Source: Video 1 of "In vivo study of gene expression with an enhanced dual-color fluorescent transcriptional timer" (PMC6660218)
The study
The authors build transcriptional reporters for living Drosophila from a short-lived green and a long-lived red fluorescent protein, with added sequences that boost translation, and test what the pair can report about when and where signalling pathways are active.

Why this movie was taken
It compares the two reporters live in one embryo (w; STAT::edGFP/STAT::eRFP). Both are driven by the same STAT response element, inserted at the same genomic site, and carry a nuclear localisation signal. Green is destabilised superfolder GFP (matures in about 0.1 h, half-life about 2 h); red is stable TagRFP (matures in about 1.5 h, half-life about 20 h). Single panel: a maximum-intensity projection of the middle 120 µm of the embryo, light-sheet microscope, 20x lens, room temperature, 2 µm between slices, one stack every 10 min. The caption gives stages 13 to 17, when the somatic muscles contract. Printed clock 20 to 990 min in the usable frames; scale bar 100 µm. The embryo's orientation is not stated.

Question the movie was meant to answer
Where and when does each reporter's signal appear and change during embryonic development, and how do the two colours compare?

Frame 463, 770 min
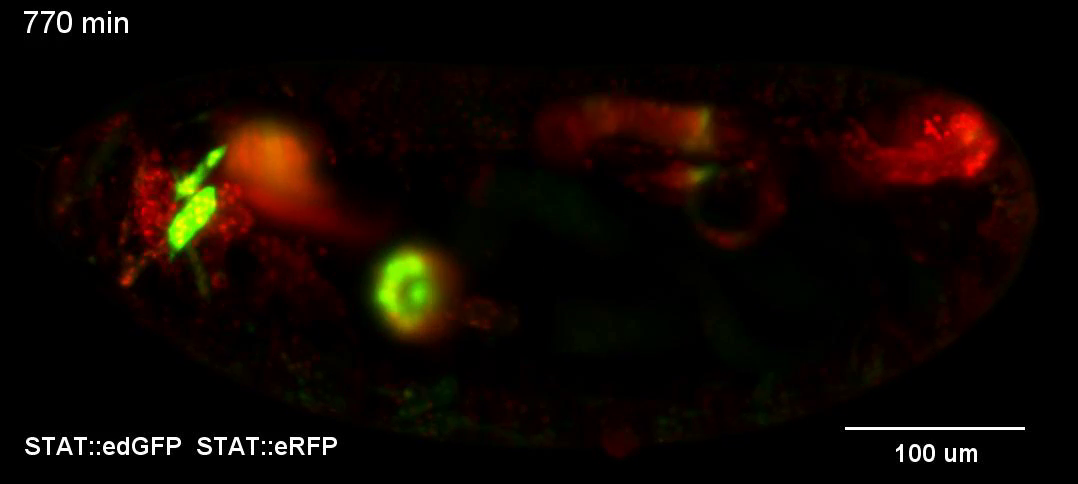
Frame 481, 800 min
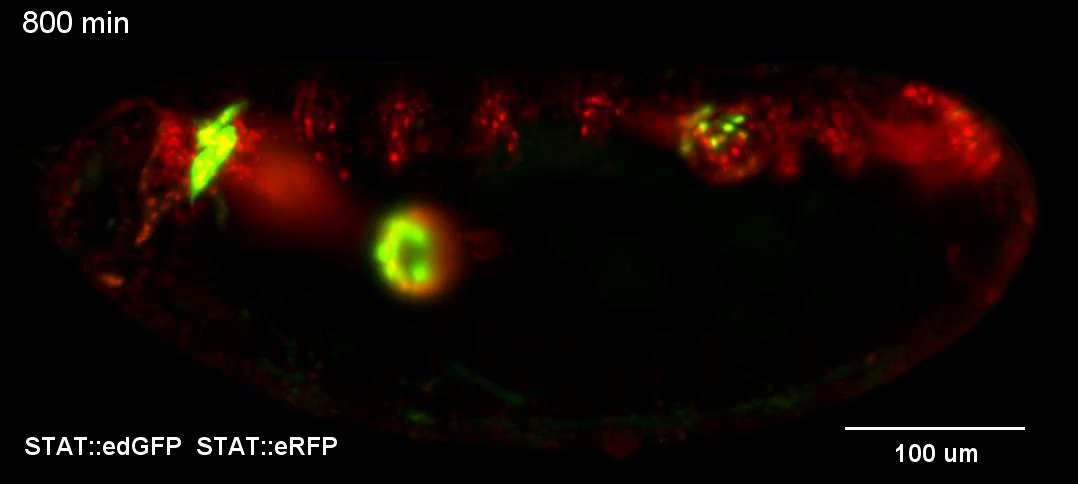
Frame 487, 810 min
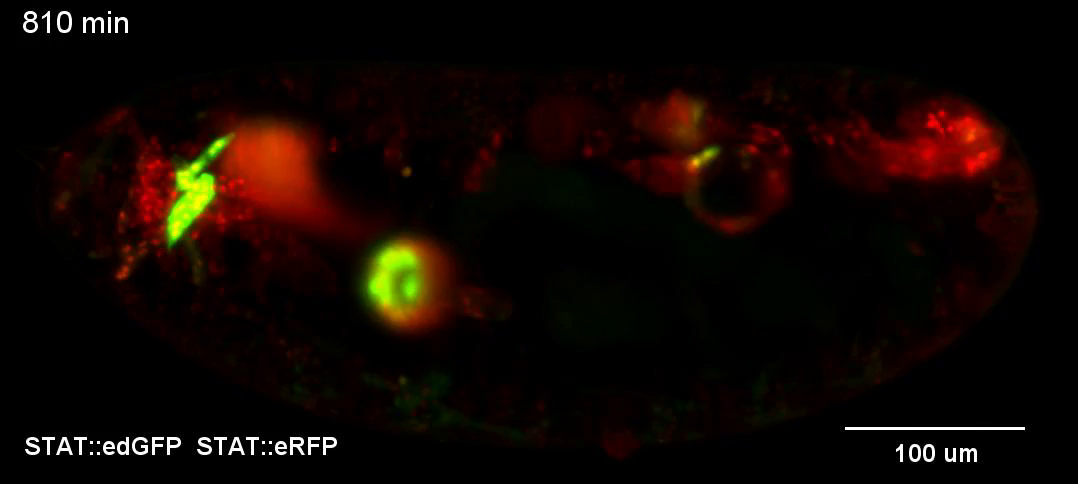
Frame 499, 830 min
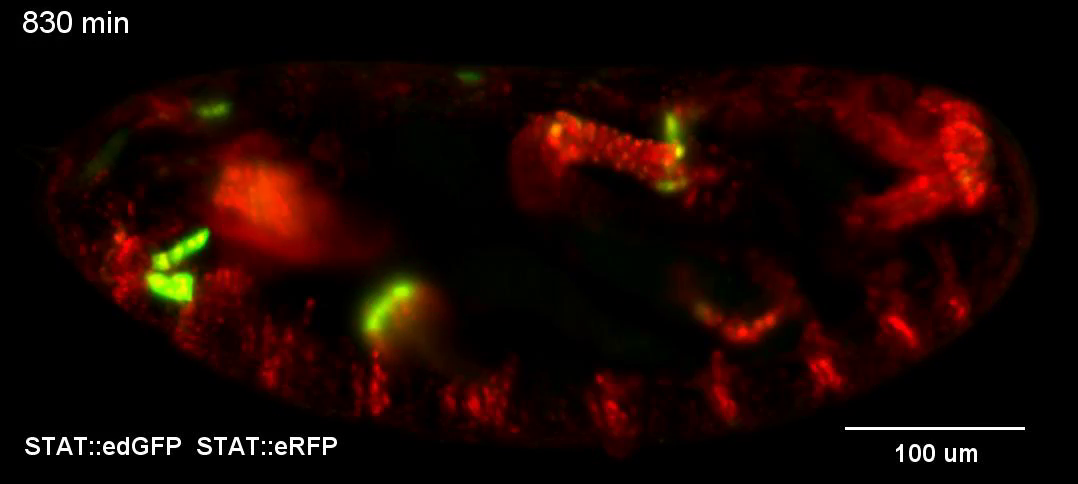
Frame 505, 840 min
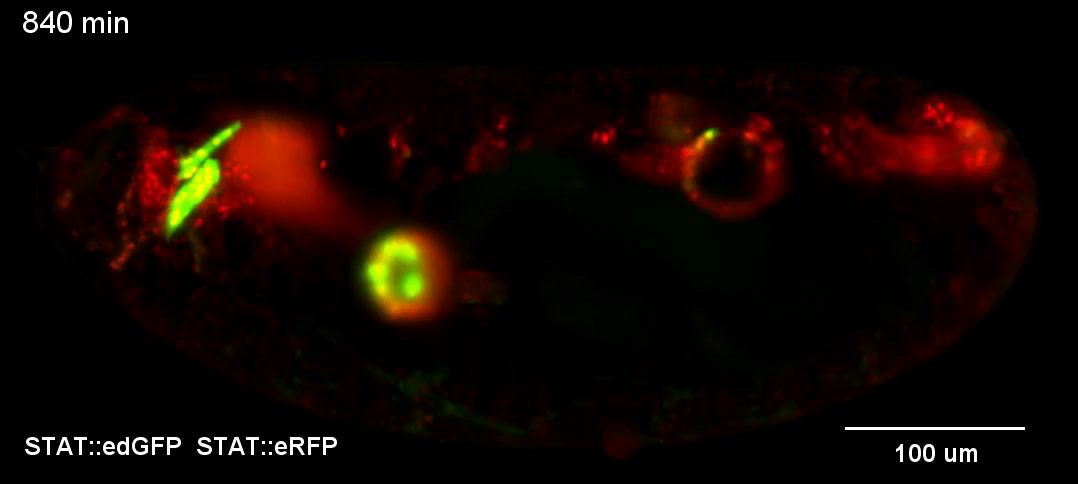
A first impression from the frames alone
EdGFP appears to fill the muscle fibre while eRFP is concentrated in its nuclei. Seen: from about 680-740 min to the end, each fibre has a smooth edGFP-rich body with discrete nucleus-sized spots that also contain eRFP. Background: both reporters carry a nuclear localisation signal, so different compartments would be unexpected. Inference: edGFP matures within minutes and may fluoresce before import, whereas eRFP matures only after it has entered a nucleus, so the compartment itself could mark protein age. Overloaded import, or altered import of the destabilised fusion, are alternatives. Clipping is a serious caveat: if edGFP is at the display ceiling in nuclei, a uniform ratio could look like this.

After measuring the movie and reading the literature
Smooth green muscle is mostly clipped display brightness
Two head fibres look filled with green while red sits in their nuclei, but the green there is mostly clipped at maximum brightness, and where it is not clipped the movie shows no consistent difference between the colours.

Tests that would settle this, raw nuclear ratios with a nuclear dye, blocked translation and a degron swap, cannot be run on a compressed projection. One count also goes against my reading: among unclipped spots chosen in red, green is flatter in 50 of 52.

That count does not survive a check on how spots were chosen. Picking peaks and gaps in red exaggerates red contrast. With the same rule applied to green, green is flatter in only 17 of 39. The unclipped data thus show no consistent direction. They do not prove equal ratios, so the first reader's refuting condition is not met strictly.

The appearance itself is real: from about 680 min each head fibre, muscle by its shape only, is a smooth green spindle with red spots. But 73-90% of its core is at or beside clipped green from frames 445 to 565, and 51% at 583 and 595. A simulated pattern identical in both colours, with green three times brighter and clipped, gives gaps of 0.92 in green and 0.43 in red, close to the observed 0.90 and 0.56. As green dims, it forms beads; 56% of 75 late green maxima lie within 3 px of a red one, against 17% expected at random. Frame 583 does not fit, and colour sharing in the video may raise the match.

In the one companion movie opened, 2 of 2 measured trunk fibres, mostly unclipped, fill with green first. As green falls, red rises along the same fibre body. Slow-maturing red is therefore not confined to nuclei in those two fibres. Red looked spottier there in 9 of 10 measurements, but adding the surrounding red noise to the green pattern brackets the red value in 10 of 10. A faint leg near the head fibres showed no clear red rise, which is uninformative or slightly adverse.

Both proteins share the SV40 import signal, but their tails differ. Leakage, import overload, optical blur and unequal import are all untested causes of diffuse green. Age marked by compartment keeps about 5%: smooth green precedes clipping, but if import takes minutes, a two-hour protein should leave little outside the nucleus (inference).

The source paper prints these fibres in Fig. 3 and Fig. 3 supplement 1; I found no comment on their subcellular pattern in the passages read. The nearest other papers opened do not make this comparison. Nothing new is demonstrated in these two fibres.

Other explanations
1. Compartment marks protein age, ~5%. For: fibre is seen as smooth green before clipping; 50 of 52 red-chosen spots; late green beads could mean young cytoplasmic protein cleared. Against: 17 of 39 green-chosen; red fills 2 of 2 Video 2 fibres. Inference: import in minutes with a ~2 h half-life leaves only a few per cent un-imported. Needed test (translation block) not possible here.
2. Different import or retention of the two fusions, ~10%. For: different tails; same 50 of 52. Against: same SV40 NLS and similar leader; 17 of 39. Needed test (degron swap) not possible here.
3. Red spots largely from overlying cells in the 120 µm projection, ~5% as main cause; it also weakens every red measurement. For: many red puncta around the fibres; green-chosen spots at 337-403 have no red peak (red 0.95). Against: late bead coincidence, 56% v 17%.
4. Codec leakage: shared luma may raise the bead coincidence and correlations; at gain 1 it does not create a ratio difference.

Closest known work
Nearest opened: PMC6660218 (source; keyword reading and figures): same reporters and same fibres, no subcellular comparison.
PMC10656463 NaNuTrap (opened by keyword): maturation delay and nuclear labelling in fly embryos; no two-colour compartment-as-age claim.
PMC4687419 (opened by keyword): 10xStat-GFP in larval muscle; no two-reporter compartment comparison.
PMC9807615 (abstract only): overexpressed NLS protein that is mostly cytoplasmic, other cells.
Left as new: nothing demonstrated. Searches 17-19, 21, 22, 29 found no direct report of NLS-reporter leakage in fly muscle; that it is familiar is background knowledge.

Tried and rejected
First all-time unclipped contrast (red 0.58, green 1.03, n=68): many edge spots; replaced by core-only spots and the selection swap. The earlier late value of 0.60 v 0.53 (n=13) also came from red-chosen spots, so it carries the same bias.
Video 2 dorsal stripes: red 0.59, green 0.88, n=523 unclipped, green flatter in 85%; red-chosen too, so not muscle-specific evidence.
Faint green leg: green 22-36 above flank, red 1-14, with no clear red rise over ~190 min (343-463); red too weak and crowded to judge, but it does not repeat the red filling seen in Video 2.
B190 in a check used a wrong offset and was discarded; redone in a check. Video 2 early matches A132 and A142 were misplaced, and frames 150/157 and 195/200 repeat one image.

